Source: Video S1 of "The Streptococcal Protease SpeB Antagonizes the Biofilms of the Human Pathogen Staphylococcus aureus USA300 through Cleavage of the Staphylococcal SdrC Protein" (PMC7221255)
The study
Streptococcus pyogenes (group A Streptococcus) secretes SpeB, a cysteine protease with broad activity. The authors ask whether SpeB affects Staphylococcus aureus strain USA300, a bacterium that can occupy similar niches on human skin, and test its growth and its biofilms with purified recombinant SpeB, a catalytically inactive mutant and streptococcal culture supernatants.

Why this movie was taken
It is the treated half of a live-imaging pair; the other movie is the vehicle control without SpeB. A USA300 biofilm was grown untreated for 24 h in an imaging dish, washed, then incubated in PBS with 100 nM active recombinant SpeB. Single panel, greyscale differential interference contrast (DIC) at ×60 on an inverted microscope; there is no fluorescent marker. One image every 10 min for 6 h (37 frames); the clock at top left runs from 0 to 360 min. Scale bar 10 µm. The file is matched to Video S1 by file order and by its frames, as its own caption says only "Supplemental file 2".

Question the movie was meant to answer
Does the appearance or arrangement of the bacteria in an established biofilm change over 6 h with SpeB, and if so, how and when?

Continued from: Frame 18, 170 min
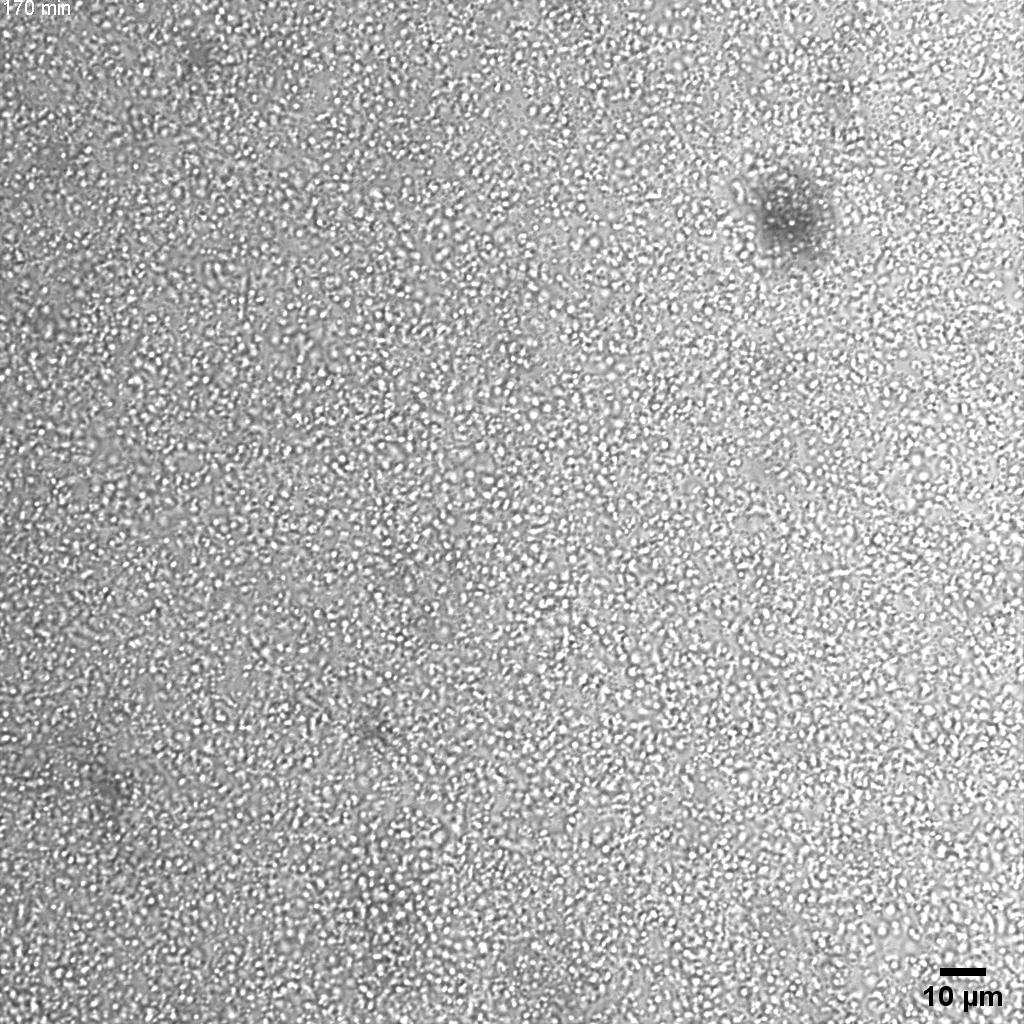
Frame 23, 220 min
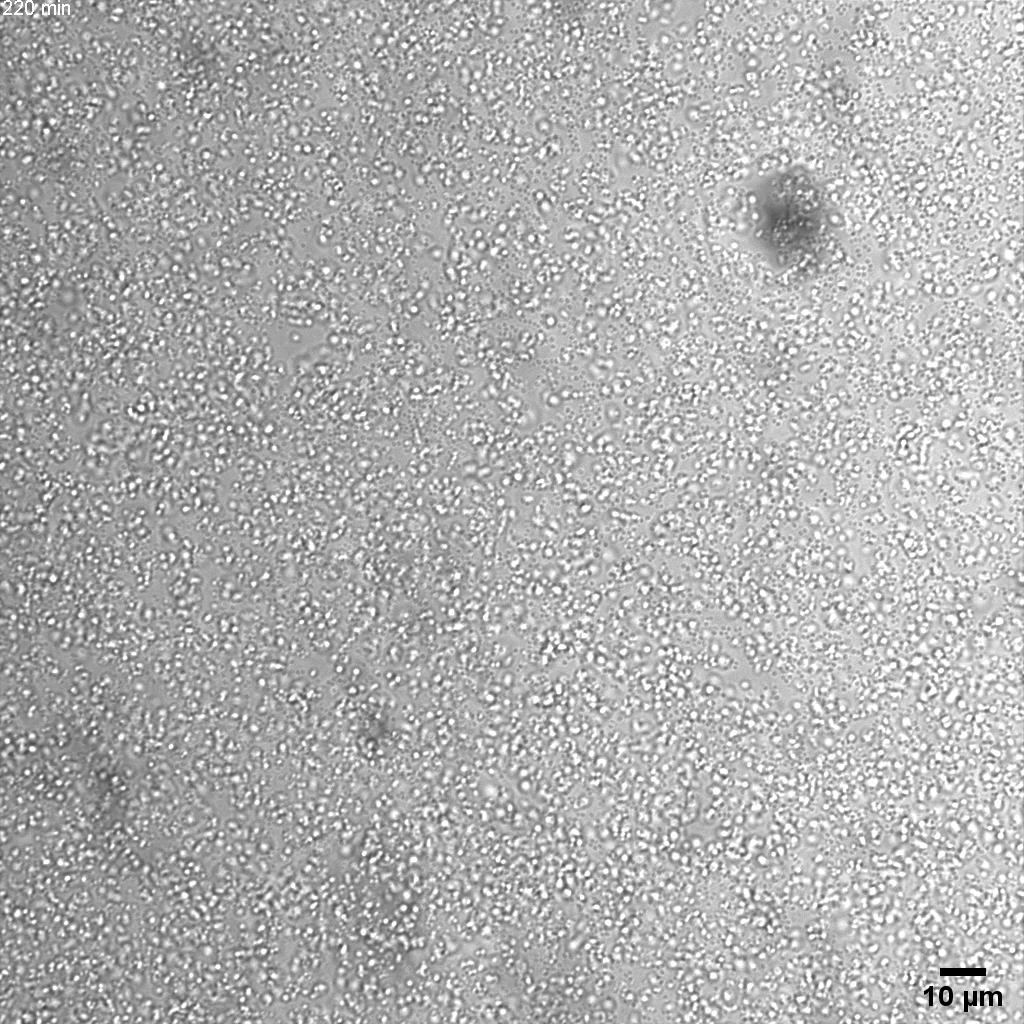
The loosened biofilm leaves its plateau: between 170 and 220 min the carpet of bright cocci thins progressively, by roughly a quarter, beginning by about 180 min and becoming plain by 200 min. Smooth spaces now separate many cells across the field, most clearly in the upper half and less toward the bottom. My reading at 150 to 170 min of chance gaps alone now looks incomplete, because the opening has become widespread and sustained.

As bright cells become sparser, the tiny dark dots beneath them are uncovered in larger numbers. Many dots hold the same positions from image to image while the bright cells above do not, so they are probably cocci resting on or attached to the dish, hidden until now by a mobile upper layer.

Cells that SpeB has loosened are probably drifting out of view. The vehicle-treated biofilm, filmed over the same period, shows no such thinning, which argues against a general focus or lighting change as the cause. Real loss from the upper layer is therefore likely, although DIC cannot show where the cells went; no pile re-forms.

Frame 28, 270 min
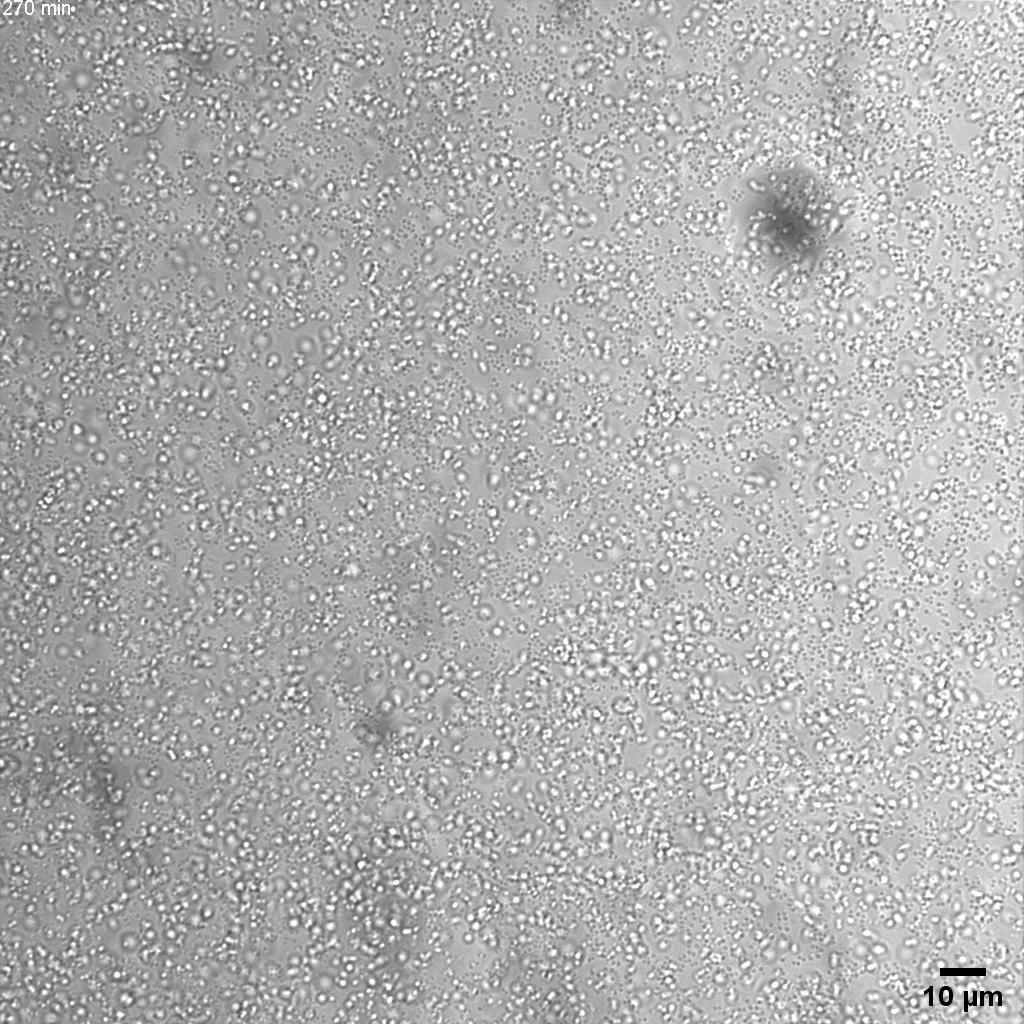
The loosened biofilm keeps shifting from a crowded layer of bright cocci to a sparser one over dark dots, gradually from 220 to 270 min. Bright cells fall by about another quarter and become more widely spaced, including toward the bottom, which lagged earlier, and more carry blurred rings, as cells well off the focal plane would. The exposed dots, meanwhile, rise by about a third. They are uniform and about 1 µm across, so they are probably whole cocci at a common height rather than lysis remnants.

Many dots keep exactly the same arrangement over tens of minutes while the bright cells above exchange continually. Two populations therefore seem to coexist: cocci still held on the dish, and cocci that SpeB has probably freed above them. Departure of the upper cells would uncover the fixed ones, which explains both trends without transferring cells from one to the other, although some new sticking is possible.

The dots barely change in sharpness from 240 to 270 min, so focus drift is a weak explanation for this part of the thinning. No clusters re-form, so cohesion has not visibly returned.

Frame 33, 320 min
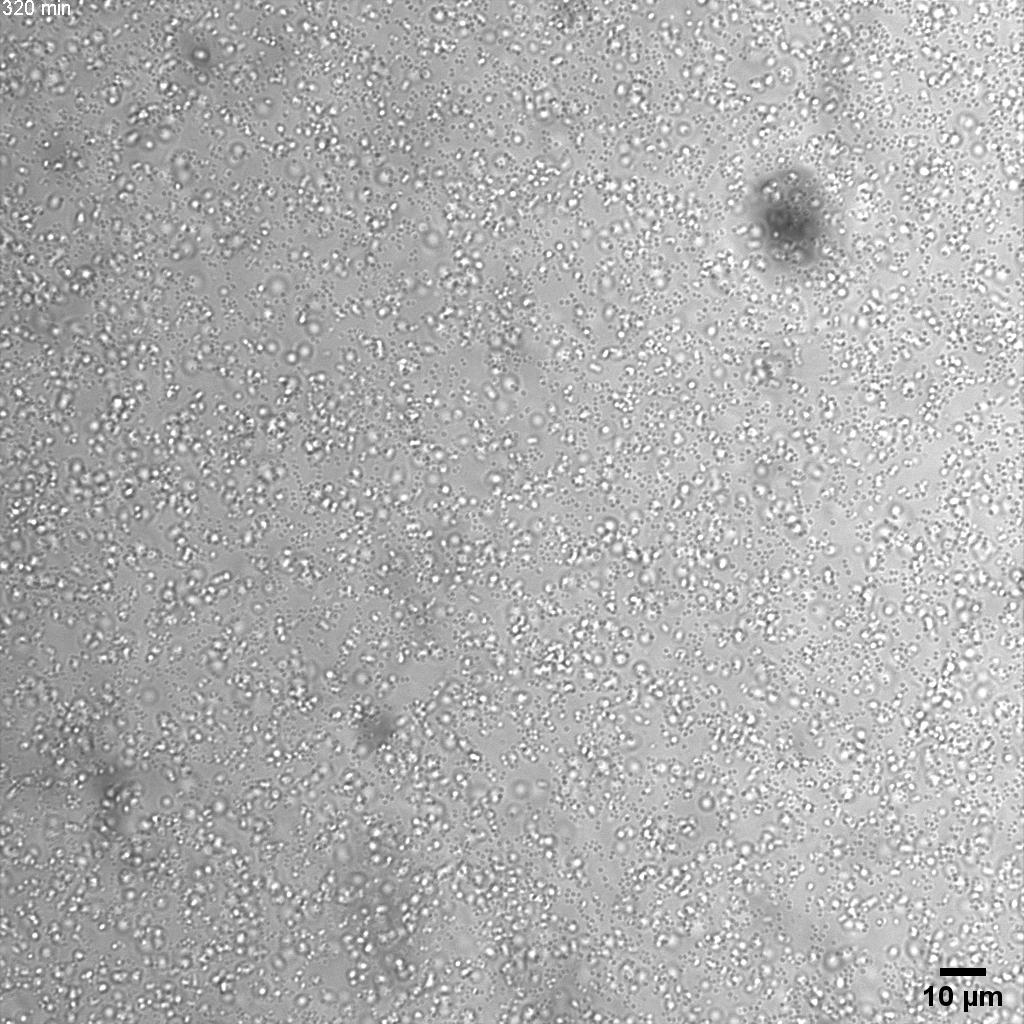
The loosened biofilm continues the same slow change from 270 to 320 min. Bright cocci fall by a further fifth to a quarter, smooth spaces between them widen, and fields of uniform dark dots spread between the remaining cells. The absolute step is smaller than the one around 200 min, with no burst of release and no pile rebuilding.

The dots keep their arrangement: the same rows, pairs and small groups recur from image to image, and dots exposed earlier are largely still in place. Freely moving cocci would lose such a pattern within a minute or so, so these cells are probably attached to the dish. SpeB has therefore not freed every cell; some surface links may resist the protease, lie beyond its reach, or depend on something other than protein.

The bright cocci above them are rarely in the same place 10 min later, which fits free cells. Free cells should reach a settled height distribution within minutes, so the hours-long trend points to gradual loss from the viewed layer, while the dots' steady sharpness argues against focus drift. Many cocci remain whole and refractile, so dispersal without obvious lysis is still the best reading.

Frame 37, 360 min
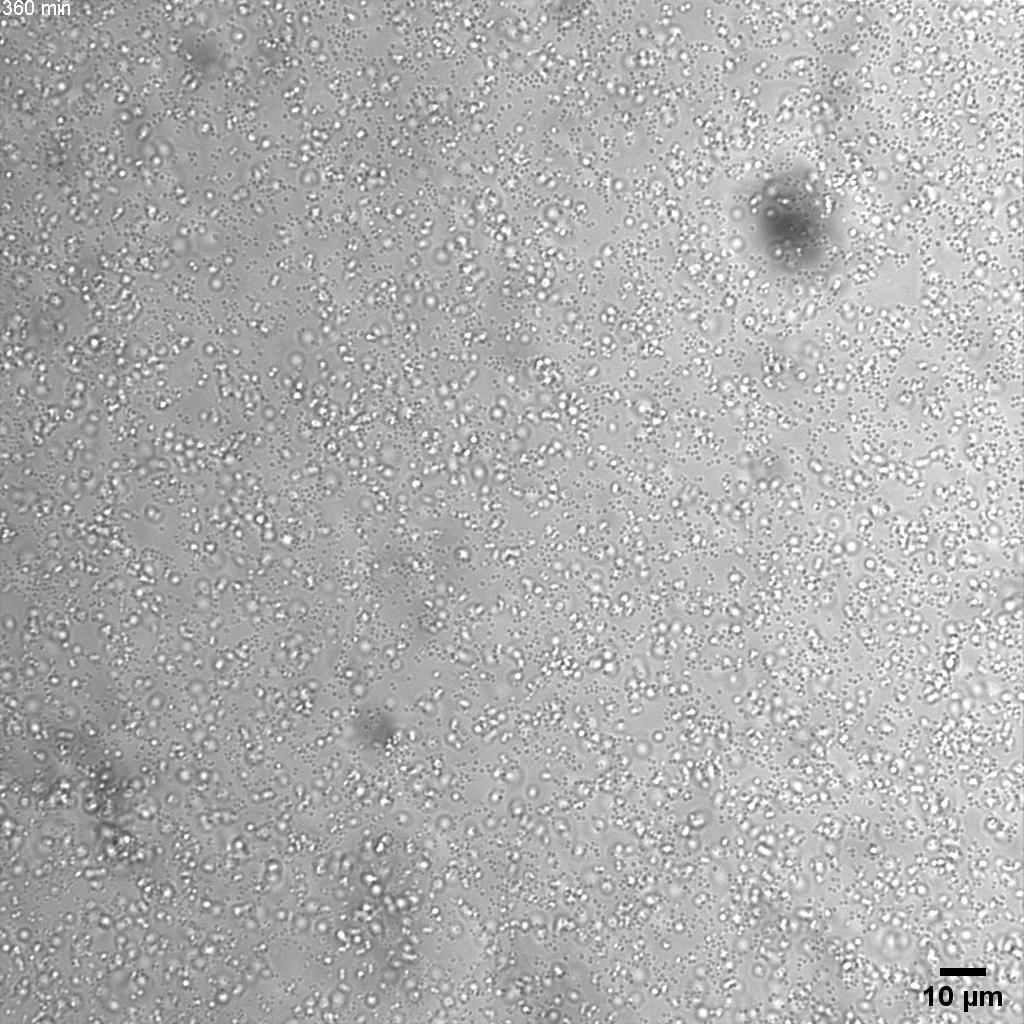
The biofilm ends the 6 h as two populations: mobile bright cocci, singly and in small clumps, above a sparse layer of attached cells. From 320 to 360 min bright cells fall by about another tenth, and a little more of the dish shows as smooth space. No large pile re-forms and no large area empties.

The dark dots hold their positions, many in rows, pairs or small groups. Some may be chance neighbours on the dish, but others are probably sisters still joined by cell wall, since peptidoglycan is a poor target for a protease like SpeB. A weak match links some of these dots to cells of the original lawn, so part of the first layer probably never let go. Different cocci cross the large fixed smudge each time, which argues against its being a surviving cluster in this layer.

Overall, clusters loosened mostly within 10 to 40 min, the last pile by 90 min, and the upper layer thinned from about 180 min. The vehicle-treated biofilm became more even too, but kept coarse piles and did not thin. This fits SpeB cutting protein links and dispersing cells without obvious lysis, although only the inactive mutant can tie it to catalytic activity.

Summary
A *S. aureus* USA300 biofilm is held together by wall proteins, secreted proteins and extracellular DNA, as known from other work (PMC4956047), and an added protease can disperse established *S. aureus* biofilms (PMC2329812, proteinase K in another strain). At 0 min the cocci formed an attached lawn with dense piles and small bare gaps. By 10 min most piles had loosened and most gaps were at least partly filled, although many lawn cells kept their places; by 40 min the cells formed a nearly even carpet. One pile lasted until 70–90 min. From 90 to 170 min the carpet stayed dense, with mobile bright cocci over a minority that did not move. Thinning of the bright cells began by about 180 min, was plain by 200 min and continued more gently to 360 min, more than halving their number. It uncovered dark dots that kept their arrangement for up to two hours, probably cocci still attached to the dish. No large pile re-formed and no widespread lysis was evident. Protein-link cleavage is the likely mechanism, but the matrix itself is invisible here.

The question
Yes, the arrangement changes strongly. Comparing 0 with 10–40 min shows the loss of clusters; 70–90 min shows the last pile fading; 170–220 min shows the upper layer opening, and 360 min the sparse end state. The vehicle movie separates what is shared from what is not. There too the gaps fill, the texture evens out and the lighting jumps near 160–170 min. Its coarse piles, however, remain to 360 min, more of its cells keep their places in the first two hours, and its bright cells do not thin. Rapid loss of cohesion and late thinning therefore go with SpeB in this pair. The limits are one field per condition, a control that started denser, and no count of cells that left. The steady sharpness of the dots makes focus drift a weak explanation after about 240 min. Neither movie tests catalytic activity; the inactive mutant must do that.

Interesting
Two populations emerged: mobile cocci above and fixed cocci on the dish, some of which seem to date from the original lawn. SpeB may cut links between cells faster than links to the surface, or surface attachment may rely partly on DNA, wall polymers or protected proteins. I am confident that the dots stay put, less sure of why. DNase with SpeB, adhesin labelling and gentle flow would test this.

The upper layer thinned about 90 min after the last pile had faded. Slow escape of freed cells, or late cutting of a second set of links, could explain the delay. The bacteria's own proteases and nucleases alone are less likely, as the vehicle-treated biofilm did not thin. I am fairly sure that the viewed layer lost cells, unsure where they went. Focus-locked z-stacks and counts of released cells would show this.

One pile outlasted the others by about 30–50 min. It may have been thicker or richer in extracellular DNA. I am moderately sure of the delay, less of the cause. DNA staining and confocal stacks would help; inhibiting SpeB with E-64, then restoring medium, would test whether piles can be rebuilt.

